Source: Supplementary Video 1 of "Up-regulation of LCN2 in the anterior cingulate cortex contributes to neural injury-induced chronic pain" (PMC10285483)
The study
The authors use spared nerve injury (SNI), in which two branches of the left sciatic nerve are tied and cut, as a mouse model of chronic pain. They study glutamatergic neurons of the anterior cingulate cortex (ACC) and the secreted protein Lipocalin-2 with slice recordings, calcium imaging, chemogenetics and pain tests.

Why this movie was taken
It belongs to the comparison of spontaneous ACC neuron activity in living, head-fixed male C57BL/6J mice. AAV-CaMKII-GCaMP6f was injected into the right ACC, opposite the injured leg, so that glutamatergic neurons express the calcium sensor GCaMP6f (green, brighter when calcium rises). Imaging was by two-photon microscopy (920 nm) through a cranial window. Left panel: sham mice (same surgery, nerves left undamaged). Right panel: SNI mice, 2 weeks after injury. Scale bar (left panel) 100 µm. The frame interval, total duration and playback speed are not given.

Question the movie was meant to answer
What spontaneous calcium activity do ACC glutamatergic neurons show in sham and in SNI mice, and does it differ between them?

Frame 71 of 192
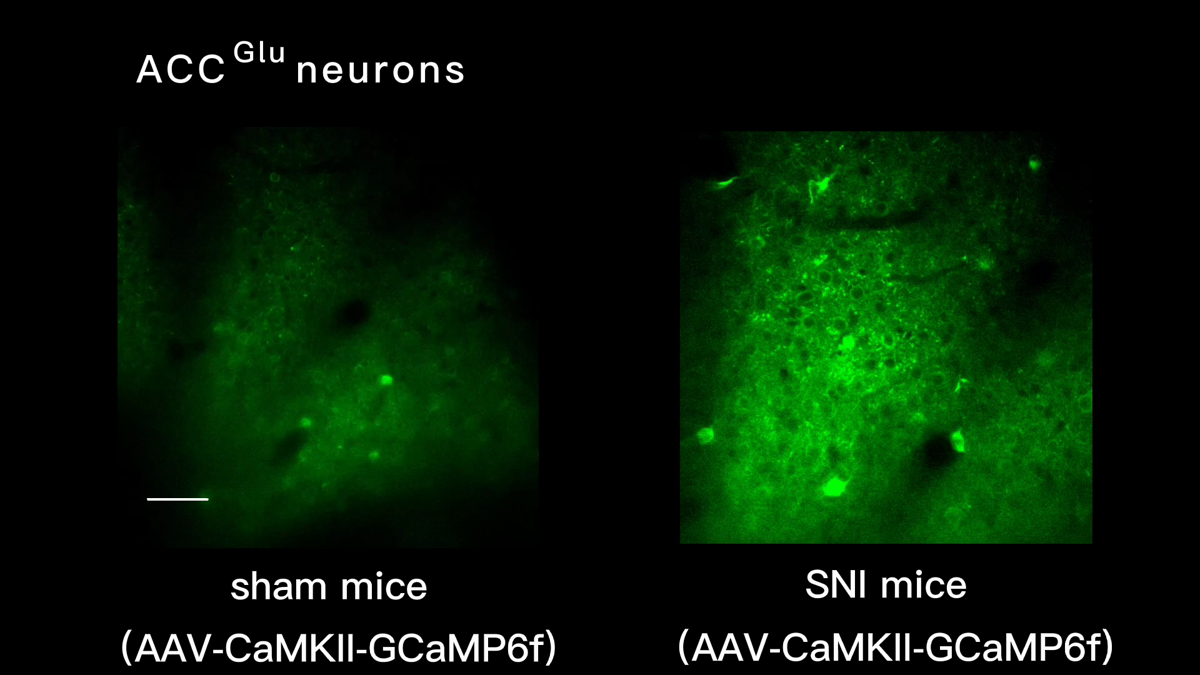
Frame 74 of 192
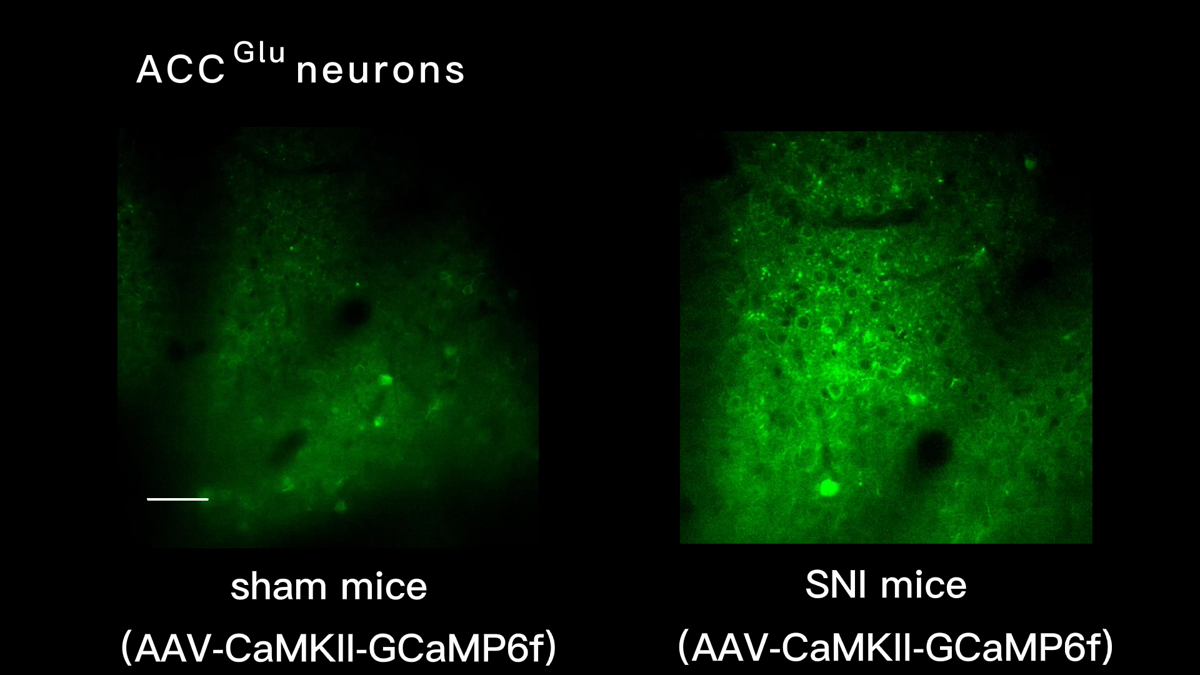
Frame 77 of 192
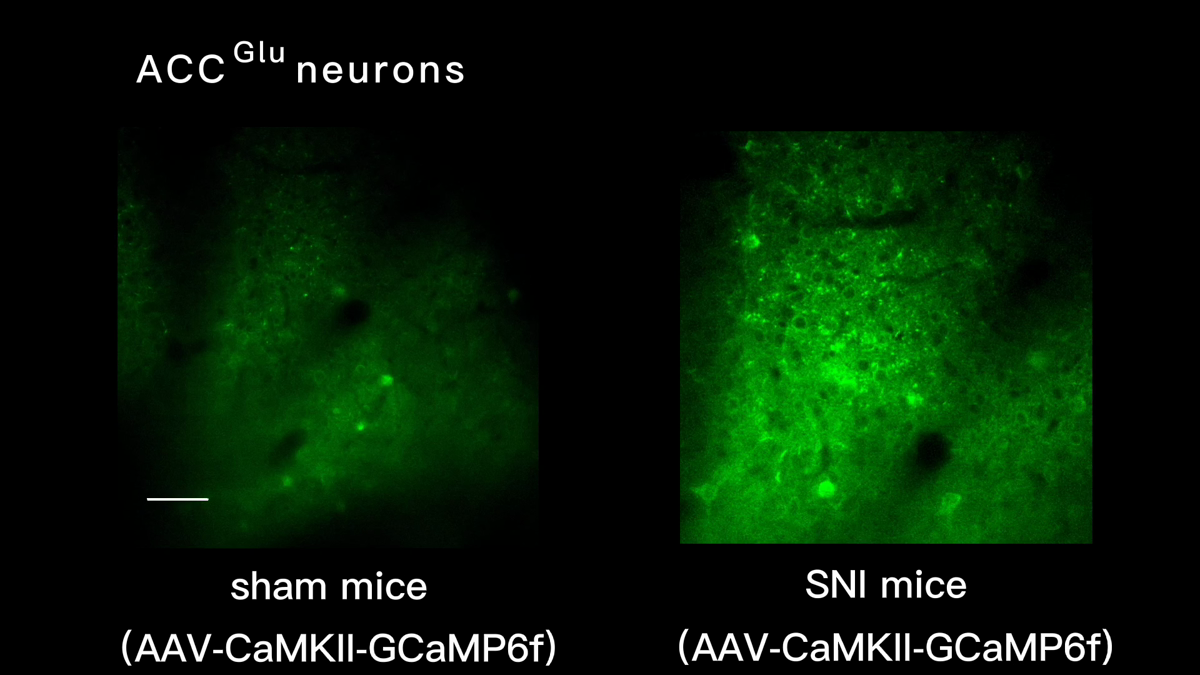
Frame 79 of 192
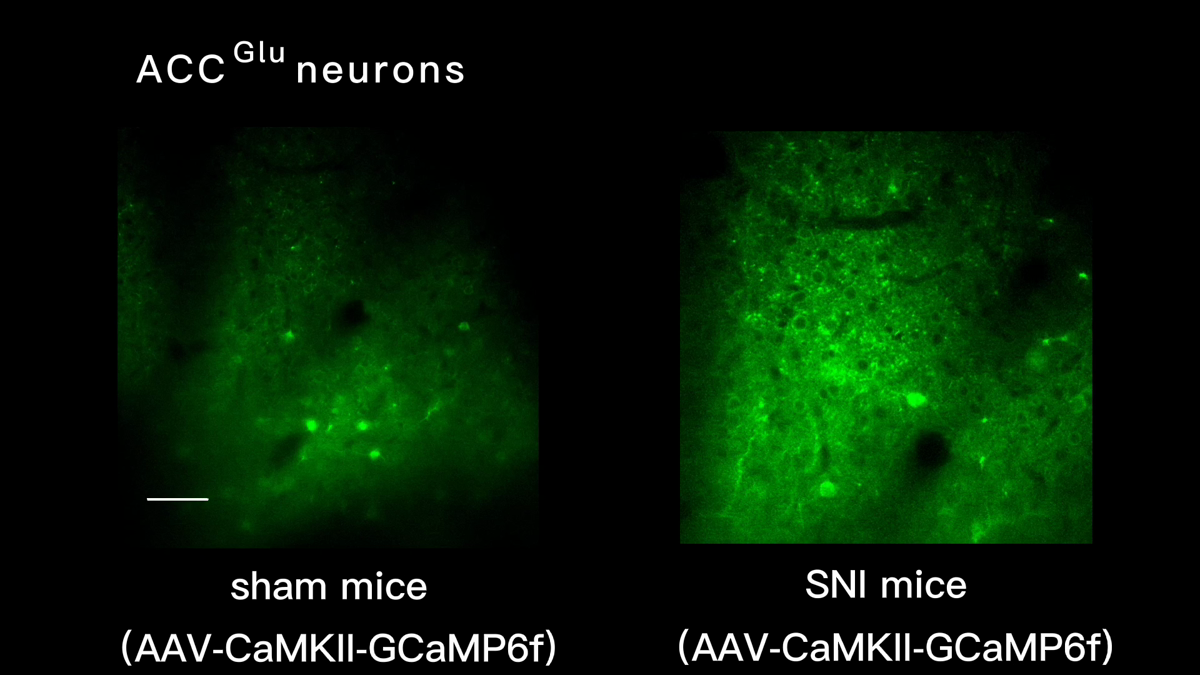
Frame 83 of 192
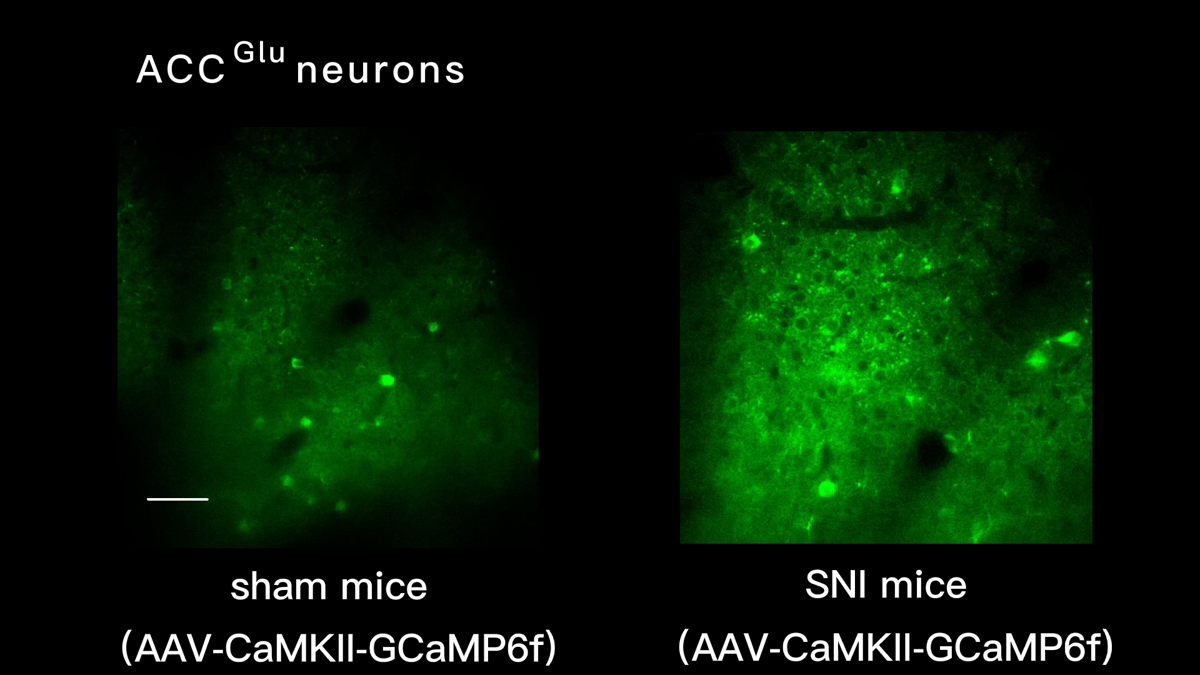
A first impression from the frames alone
Tissue displacement coincides with fuller neuronal activity in both animals and may mark a behavioural state. Seen: SNI neurons show their widest joint loading in the step when the tissue slides and changes depth (71-72). The deep soma stays strongly loaded through much of the displaced period, and the old plane returns by 91. The notes also place several multi-cell sham episodes at images with changed vessel outline or texture (6, 79, 103, 125, 154-155). The notes treat this motion as a confound. Known: brain motion in awake head-fixed mice often accompanies body movement or arousal, and ACC neurons are modulated by both. Inference: some bursts may be tied to movement, flinching or arousal rather than being truly spontaneous. An SNI-sham difference could then partly reflect behaviour. The deep soma helps here: within the displaced plane it is bright at 71-77, faint at 82 and bright at 83-87, so focus alone does not explain it.

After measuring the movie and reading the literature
Brain shift brings different neurons into view
In the one nerve-injured mouse shown, the brain once slid by about 8 µm and changed depth for eight images; 10 of the 14 brightest spots then visible appear at no other time, which fits other cells coming into view, while some familiar cells also brightened, and nothing in the movie shows whether the animal moved or was aroused.

The question is whether fuller ACC activity accompanies movement of the brain, and whether that marks a behavioural state. The second part cannot be tested: there is no face, paw, pupil or running record, and no reference colour or depth stack. The evidence is one episode in one injured mouse and small motion in one sham mouse.

The SNI movement is real. In eight consecutive distinct images (frames 71-90) tissue is displaced by up to 5.2 pixels, about 8.5 µm, against ordinary jitter of 0.2 pixel. The texture stops matching the usual plane after sideways correction, so depth very probably changed, and strips within one image shift differently, as when tissue moves during a scan. The old plane returns at 91.

Much of the apparent burst is a change of cast. Of the 14 brightest spots in the episode, 10 appear in none of the other 96 images; ordinary eight-image windows have a median of one such spot, at most three. Previously seen bright spots number 4, an ordinary value. A frequently active cell at upper left vanishes throughout. This count does not carry to dimmer spots: 53 of 74 lie where static images are also sometimes bright, above the static maximum of 40. Shifted texture and real firing could both contribute.

Some firing is real. The deep soma is bright, faint at 81-82 and bright again while the plane barely changes, as the first reader said. It and a cell right of the vessel brighten together at the first displaced image. Yet they are also jointly active in four static images, and 131 is a large event without displacement. Across static SNI images motion does not track activity in the near-full-field test (rho 0.05, p 0.58), although earlier part-field tests were weakly positive.

The sham events are real and draw on an overlapping set of cells; the vessel distortion is mostly a soma lighting at its edge. Jitter is 0.2-1.1 pixel. In 7 of 9 event images it exceeds what the same activity painted onto still images produces, in 2 it does not; texture loss exceeds it in 3 of 9. Slight motion with sham events is thus likely, but far smaller than in the SNI episode, and its cause is unknown.

For the paper, the passages read describe no motion correction or exclusion, and three selected cells seen only in the shifted images reach 157-255 %, within the range of Figure 2L. Whether these images entered the analysis is unknown. An earlier ACC study excluded struggling and still found the SNI increase, and axial motion is an established confound. This is a known problem, seen in one recording.

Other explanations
1. Movement or arousal also recruits ACC neurons (first reader), not exclusive with the above: 0.4 for some contribution. Test needed, behaviour recording, does not exist. For: 2 of 2 tracked cells named above rise at the first displaced image; excess of previously seen dim spots; sham texture match falls with activity (rho -0.40, p 0.01), sham jitter trend (rho 0.21, p 0.07); sham event jitter above the painted control in 7 of 9 images; in static SNI images, some early tests were positive: dark-feature match (rho 0.35 with loss of match, p 0.011), upper-field jitter and texture against lower-field brightness (rho 0.27, p 0.033; -0.32, p 0.011). Against: the near-full-field SNI tests are null (jitter rho 0.05, p 0.58; texture -0.09, p 0.39); the same two cells are jointly active in 4 static images (11, 12, 21, 59; odds ratio 8.9, p 0.0096, ignoring serial dependence); 131 is large without displacement; a further tracked cell left of the vessel stays at 0-7 % in 7 of 8 displaced images (34 % at 71).

2. Sham coupling arises only because activity disturbs registration: 0.35. For: painted activity alone gives 0.04-0.30 px. Against: 7 of 9 exceed their control. The control paints only detected activity, so it may be too weak.

3. Newly seen cells were in the usual plane but silent until then: 0.15 as main cause. Texture change argues against it; not excluded cell by cell.

4. Focus change with no real firing: 0.1; the deep soma's fall and return contradict it.

5. Splice or stage refocusing: 0.1; shear and the returning plane argue against it, irregular playback leaves it open.

6. Firing with no plane change: below 0.03.

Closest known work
Nearest: PMC5919951 (opened), two-photon imaging of ACC layer 5 in awake head-restrained mice, sham versus SNI at 2 weeks. Same: region, model, raised spontaneous activity. Differs: quiet rest only, cardiac/respiratory motion under 2 µm, vertical movement infrequent, struggling segments excluded; the SNI increase survived. So the confound was already recognised. Left as new: only that this particular published movie contains such an episode.
PMC7318612 (opened): axial shifts of several µm during locomotion change fluorescence and the apparent correlation with running. Same mechanism; differs in V1 interneuron synapses, and cell bodies are said to be less sensitive to a few microns.
PMC8116624 (opened): 143 of 343 mouse ACC units modulated by locomotor-task events; supports the behavioural rival; no injury, electrophysiology.
PMC9908980 (opened): synchronised DRG and S1 activity after SNI; other areas.
PMC5785961 (abstract only): ACC membrane potential synchrony in neuropathic pain.

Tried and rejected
Raw spot counts as an activity measure: rejected, a new plane adds spots; replaced by own-plane medians, cells visible in both planes and an unselected count of newly and previously seen spots (a first version, a check, gave no output). That count weakened my first claim at low thresholds and I lowered it. Registration on bright texture: replaced by dark features. First crops missed the lower field; main numbers were repeated. Early motion-activity correlations in both animals were partly positive; on near-full panels the SNI ones vanished and the sham texture one remained, so the SNI null depends on the measure. Sham event images also have more upper-field jitter than the rest (0.50 versus 0.27 px, p 0.002), but they were chosen for their activity. Sham-SNI comparison not attempted: one field each. Order of movement and firing not resolvable.

